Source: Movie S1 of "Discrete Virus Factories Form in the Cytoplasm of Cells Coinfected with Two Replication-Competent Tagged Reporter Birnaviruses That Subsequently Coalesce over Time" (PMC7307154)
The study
The authors made infectious bursal disease viruses (IBDV, strain PBG98) carrying a small tag on the viral polymerase VP1, and used them to follow virus factories, the cytoplasmic sites of viral replication, in DF-1 chicken fibroblast cells.

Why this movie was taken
It is part of the basic description of virus factories in live cells infected with one virus, with no drug. Cells were transfected with GFP1-10 and, 24 h later, infected with PBG98-VP1-GFP11 at an MOI of 1. Green appears where GFP1-10 joins the GFP11 tag on VP1; the authors use the green foci as a marker for virus factories. Single confocal view of one infected cell, with no nuclear or cell-outline marker. Z stacks of 10 planes were taken every 4 min, stated as 16 to 18 h after infection; the 38 frames would cover about 2.5 h at that interval, so the exact end time is unsure. No clock is printed. Scale bar 10 µm.

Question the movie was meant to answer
What do the virus factories do over time in a living infected cell: do their position, number, size or contacts with each other change, and how?

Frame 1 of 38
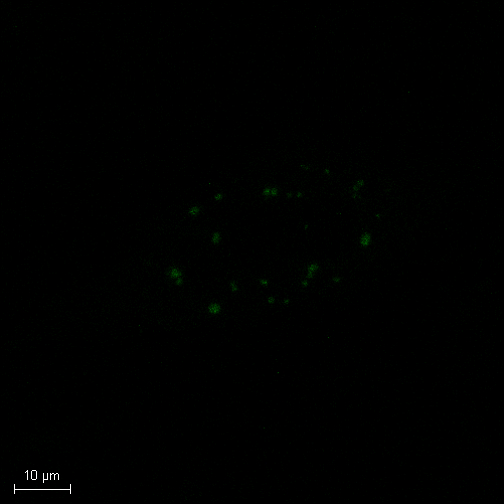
This DF-1 fibroblast is already producing IBDV polymerase and concentrating it into many separate virus factories. IBDV packages two double-stranded RNA segments in a non-enveloped capsid. From other work, VP1, the polymerase, and VP3, which coats the RNA, form ribonucleoprotein complexes that make new viral RNA in the cytoplasm, partly in association with endosomal membranes. Gathering these components in one place probably favours replication and assembly, and may keep double-stranded RNA from host sensors (PMC10218678).

The host cell supplies GFP1-10 and the virus supplies GFP11 on VP1, so fluorescence reports where tagged polymerase accumulates; it does not show RNA synthesis itself.

At about 16 h, roughly 25 foci are detectable, nearly all lying around a signal-poor central region that is probably the nucleus, consistent with a perinuclear cytoplasmic location. One faint focus projects onto that region, so it presumably lies above or below the nucleus. The foci range from under 1 µm to about 2 µm, so the factories differ in how much polymerase they have gathered, whether through age, growth or earlier joining. Several sit side by side, including a touching pair above the presumed nucleus and a large one with a small neighbour at the cell's left flank. A single frame cannot tell whether these are meeting, separating or merely overlapping in depth. Following them will test whether factories stay anchored or move, and whether contact leads to fusion.

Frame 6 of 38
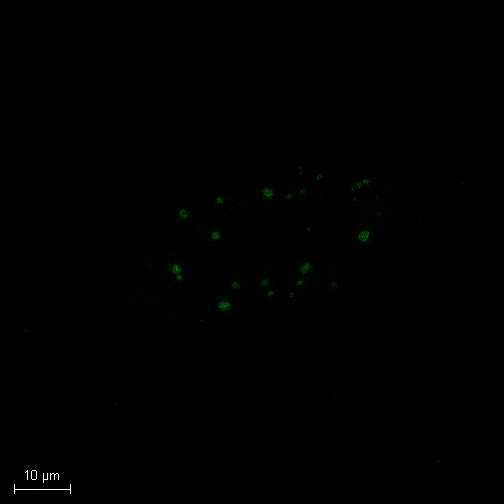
The virus factories are mobile and can merge. Above the presumed nucleus, the touching pair joins into one elongated body within about 4 to 8 min, then rounds up by 16 to 20 min into a single focus wider than either partner. A second group, on the nucleus's lower right side, also compacts from a lobed shape, although its small neighbour stays separate. Joining followed by rounding suggests the VP1-containing material can flow and is pulled together by surface tension, as in a viscous liquid-like condensate. One factory turning behind another could look similar, so the merged focus needs to stay single.

Contact alone is not enough for quick fusion: the large and small factories at the left flank remain paired and distinct throughout. A membrane or tether may separate them, or they may lie at different depths.

Other factories shift by up to about 2 µm in different directions, so this is not simply whole-cell drift; cytoskeletal or cytoplasmic movement probably carries them.

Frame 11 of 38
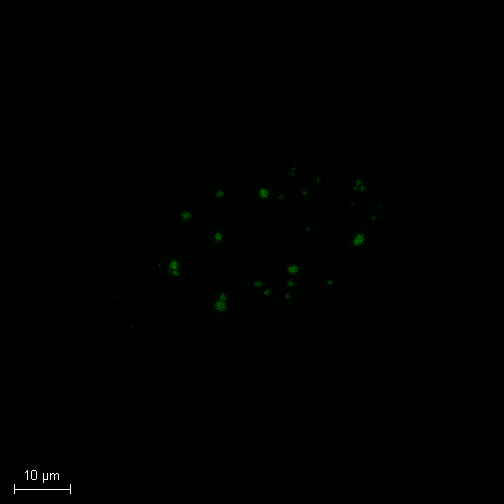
The factories keep moving, but this interval brings new contact rather than another completed fusion. At the cell's lower left, a small factory holds at about 4 µm from a large one, centre to centre, then halves that distance in a single 4 min interval, bringing their edges together, while its larger partner shifts much less. It then stays docked for the next 12 min, with a visible neck between the two bodies. Directed transport or local cytoplasmic flow could have brought it there in one burst; one track cannot distinguish these.

The merged factory above the presumed nucleus remains single and round, strengthening the fusion reading. The left-flank pair, by contrast, is still two-lobed after about 40 min. Bringing factories together and coalescing them therefore look like separate steps, the second perhaps delayed by a membrane, a viscous surface or a difference in depth.

On the nucleus's lower right side, the large factory and its small neighbour shift about 2 µm in the same direction, suggesting shared cytoplasmic movement. The large one still looks slightly lobed, so its earlier compaction was not complete rounding.

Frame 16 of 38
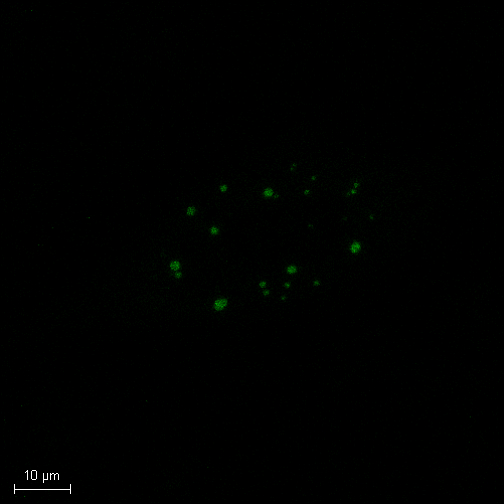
The docked factories at the cell's lower left now coalesce, giving a second, better-resolved fusion. While the smaller factory swings around its partner, the gap between them fills within about 8 min; the waist then broadens, leaving a two-lobed body at 16 min and one oval body about 2.4 µm long by 20 min, not yet round. Docking lasted some 20 min before the gap filled, which supports contact and coalescence being separate steps. Slow relaxation from dumbbell to oval fits viscous, liquid-like material, though depth overlap after the swing could contribute until the body is seen to stay single.

The left-flank pair goes the other way: its two factories end slightly farther apart, so they are probably only neighbours or loosely tethered, not slowly fusing.

New encounters are forming. A small factory closes from about 3 to 1.5 µm, centre to centre, on the earlier fusion product above the presumed nucleus, and two small ones below the nucleus also draw closer. Neither pair has merged.

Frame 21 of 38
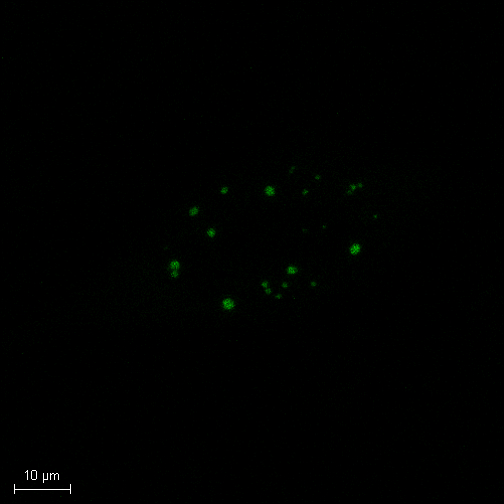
The virus factories complete both processes that were under way. Above the presumed nucleus, the small approaching factory docks on the earlier fusion product, becomes a bulge on its side by about 8 min, and is absorbed into one round body by 12 min. That body then stays single, so this factory has probably grown by at least two successive fusions. At the lower left, the oval fusion product rounds up over roughly 12 min and also stays single, which makes overlap in depth less likely. The quicker absorption of a tiny partner fits viscous, liquid-like material, since less of it has to flow, though docking times also differ.

The left-flank pair swings into line and closes up again but keeps two lobes, so its earlier separation was not lasting; a tether or a barrier to fusion remains possible. The two small factories below the nucleus draw slightly closer, to about 1.3 µm between centres, without merging.

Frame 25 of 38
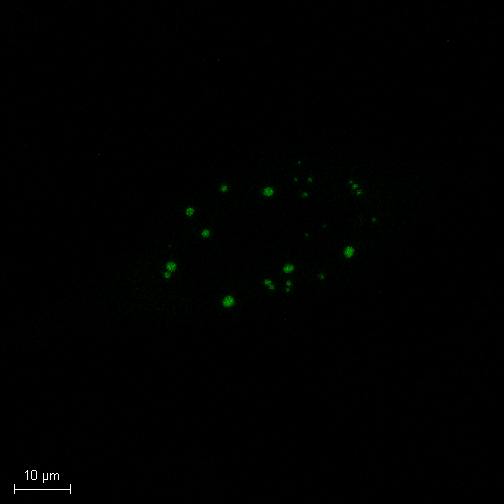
The smaller virus factories keep forming contacts, but none clearly fuses over these 16 min. Below the nucleus, a second pair of small factories closes from about 2.3 to 1.2 µm between centres within 4 min, then stays side by side for 12 min. The pair already there also stays two-lobed. Their small size predicts quick coalescence once the surfaces join, so the delay probably lies in establishing true contact, not in slow flow; a barrier or difference in depth remains possible.

Contacts also rearrange. The three small factories at the cell's upper right turn as a row about the middle one without merging, and the left-flank pair swings again while staying paired, consistent with shared cytoplasmic movement or loose tethering. At the cell's top edge, two faint factories that have sat about 1 µm apart since the start move apart over 8 to 16 min, ending about 3 µm from each other. They were already double, so this is unfused neighbours parting, not fission.

Both large fusion products remain single and compact, supporting lasting coalescence.

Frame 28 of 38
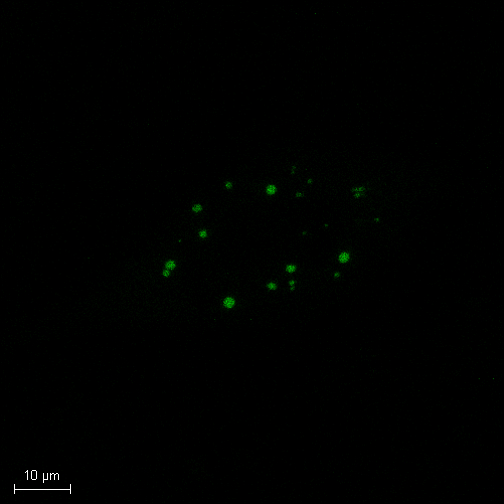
Coalescence now reaches the small virus factories: of the two close pairs below the nucleus, the left one merges. Its lobes are still distinct at 4 min, form one oval at 8 min and a compact body at 12 min. Rounding this fast after a longer wait side by side supports the idea that establishing true contact, not flow, limits small-factory fusion. The pair beside it stays two-lobed, as does the left-flank pair, so proximity alone is still not sufficient.

On the nucleus's lower right side, a small factory and the large one approach each other, halving their separation from about 6.5 to 3.5 µm. The small one travels farther, about 2.6 µm, probably through transport or cytoplasmic flow. The upper-right row folds into a tight cluster, where fusion cannot be resolved.

The two faint factories at the top edge return to within about 1 µm, favouring reversible encounters between neighbours over fission.

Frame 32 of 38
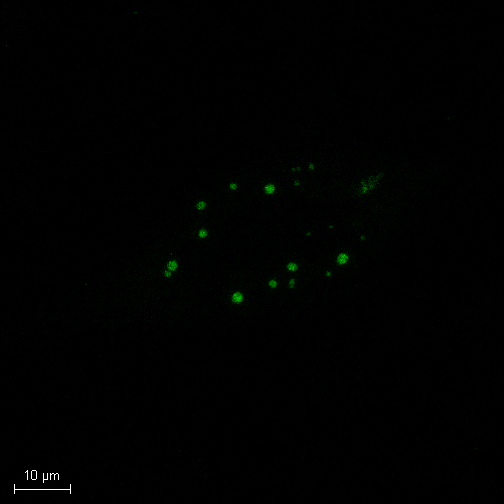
The last close pair of small factories below the nucleus now coalesces. Its two lobes persist for 8 min, the gap between them fills by 12 min, and they form one oval by 16 min. It has yet to round up, but the order repeats the neighbouring fusion: a long wait side by side, then quick joining. The left-flank pair still stays two-lobed.

The upper-right cluster resolves into three separate factories at 12 min, so its earlier folding was not fusion. In the next 4 min it becomes a diffuse streak about 5 µm long; the factories probably moved during the Z stack, although real stretching is possible. Two small factories near the top edge shift outward by about 2 to 3 µm in that same interval, suggesting local cytoplasmic or cytoskeletal movement, while the large fusion product nearby barely moves.

On the nucleus's lower right side, the earlier approach stalls at about 3.5 µm. A faint peripheral factory makes most of its 4 µm inward shift within one interval, which probably reflects intermittent transport.

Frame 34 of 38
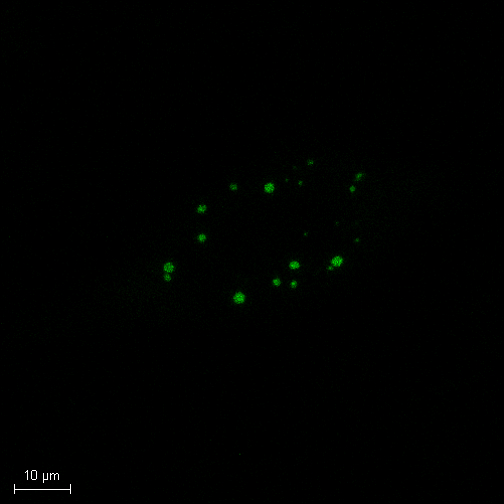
The final small-factory fusion below the nucleus now finishes relaxing: the oval shortens by 4 min and is a compact, round body by 8 min. This completes the sequence of long waiting, joining and rounding, and strengthens the reading of viscous, liquid-like material.

The stalled approach on the nucleus's lower right side resumes. The small factory moves toward the large one first, then the large one shifts toward it, narrowing their separation from about 3.8 to 1.7 µm. Their edges now nearly touch, but both remain distinct, so this is at most docking. Movement of both partners suggests local cytoplasmic or cytoskeletal motion rather than capture of a small factory by a fixed large one.

The upper-right streak gives way to discrete factories, favouring rapid movement during the Z stack over lasting stretching. Two remain clearly visible, about 2.5 µm apart; the upper is still irregular, so the third may lie within it, have fused, or be too dim or deep to see. The left-flank pair swings again without fusing.

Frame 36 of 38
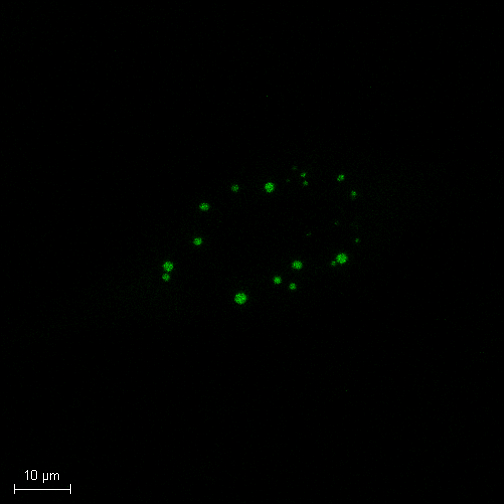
The factories exchange neighbours over these 8 min without a clear new fusion. On the nucleus's lower right side, the newly approached large and small factories stay about 1.7 µm apart between centres while both shift about 1 µm together and the small one swings slightly around its partner. Their shared movement suggests docking, loose tethering or a common cytoplasmic flow, but they have not coalesced.

Near the top edge, a small factory moves about 2.6 µm inward, closing from roughly 4.1 to 1.5 µm on its neighbour, which shifts far less. This again fits reversible encounters. In the upper-right group, the irregular upper factory looks double at 4 min and more compact at 8 min as it moves away from the lower one. It may contain the missing third factory, though fusion is unresolved.

The two fusion products below the nucleus stay compact and about 3 µm apart, supporting lasting coalescence; the left-flank pair remains two-lobed.

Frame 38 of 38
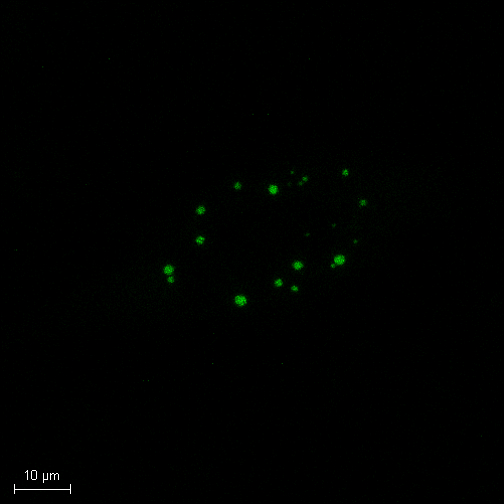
The cell ends the movie with its factories still moving and pairing, and one more probable fusion. In the upper-right group, the upper factory, lately two-lobed and then oval, is a single round focus by 4 min and stays so at 8 min, the same order as the earlier fusions; depth overlap is not excluded. The lower one jumps about 3 µm outward, looks smeared into several spots, then comes partway back as one focus, which fits fast cytoskeletal or cytoplasmic movement during the Z stack.

The late-docked pair on the nucleus's lower right side stays about 1.6 µm apart between centres without merging. The left-flank pair briefly opens to about 2.1 µm with a clear gap, then closes to 1.8 µm, so it is at most loosely tethered. The top-edge pair draws in to about 1.1 µm.

Over the movie, at least five fusions ended in compact bodies that stayed single, with no convincing fission, and detectable foci fell from about 25 to 21. Factories never seen to fuse also gained roughly threefold VP1 signal without widening, so coalescence is not the only way they accumulate polymerase. The behaviour supports mobile, viscous liquid-like condensates; later work on this virus found rapid photobleaching recovery and dissolution by 1,6-hexanediol (PMC8941928).

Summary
IBDV concentrates its polymerase, VP1, into cytoplasmic factories that move, meet and sometimes merge, while also gaining signal. At the start (about 16 h after infection), some 25 factories lie mostly around a signal-poor region that is probably the nucleus. A touching pair above it joins by 4-8 min and rounds up by 20 min. At the lower left, a small factory jumps to a larger one by about 28 min, stays docked for some 20 min, coalesces by 60 min and rounds up by about 72 min. The product above the nucleus absorbs another small factory at about the same time. Below the nucleus, two small pairs fuse at about 104-108 and 120-132 min. Joining followed by rounding fits viscous, liquid-like material pulled together by surface tension. Other contacts persist, rearrange or separate. By 148 min about 21 foci remain, a drop in line with the fusions, although faint foci make both counts approximate. VP1 signal in the foci rises about 2.7-fold over the movie.

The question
Factories change position, meet and coalesce, becoming fewer and in some cases larger. The movie answers this clearly for movement and fusion. Frames 1-6, 11-21, 25-28 and 28-34 show the fusions, and the products stay single through frame 38. There are five clear fusions and probably two more: a lobed body on the nucleus's lower right side that compacts over frames 1-8, and the upper-right pair that rounds up over frames 35-37. I saw no convincing fission, though it has been reported for these factories (PMC10218678). The answer is partial for factory number and growth mechanism: depth overlap, faint foci and 4 min sampling hide events, and VP1 signal reports neither RNA synthesis nor material state directly. One cell cannot show how typical this is.

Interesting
1. The left-flank factories stay paired for 148 min, about 1.4-2.1 µm between centres, while others fuse after similar or shorter waits. They open a clear gap in frame 37 and close again, so they are probably neighbours or loosely tethered. The factories are not membrane-bound in later work (PMC8941928), so a tether, an intervening organelle, a surface difference or depth is likelier than an enclosing membrane. Faster three-dimensional imaging with membrane labels, or correlative electron microscopy, would test this.

2. Factories never seen to fuse, such as those at the upper left, brighten about threefold, while empty background stays constant, so display scaling is unlikely to explain it. They do not widen, although threefold more material at constant density should widen a sphere by over 40%. Tagged VP1 may become denser, or GFP halves may still be joining and maturing; growth in depth is possible. Summed Z-stack intensities, with VP3 and nascent-RNA labelling, would help.

3. Two kinds of movement appear: the large right-side factory drifts about 6 µm inward in steps of at most about 0.8 µm per interval, whereas small ones jump 2-4 µm within one interval. One faint factory travels about 4 µm or more inward around frames 15-18 and ends over the signal-poor region, presumably above or below the nucleus. Slow cytoplasmic rearrangement and intermittent cytoskeletal transport could explain these; nocodazole or cytochalasin D reduces large-scale factory movement in other work (PMC10218678). Faster tracking with nuclear and microtubule markers would show which applies here.

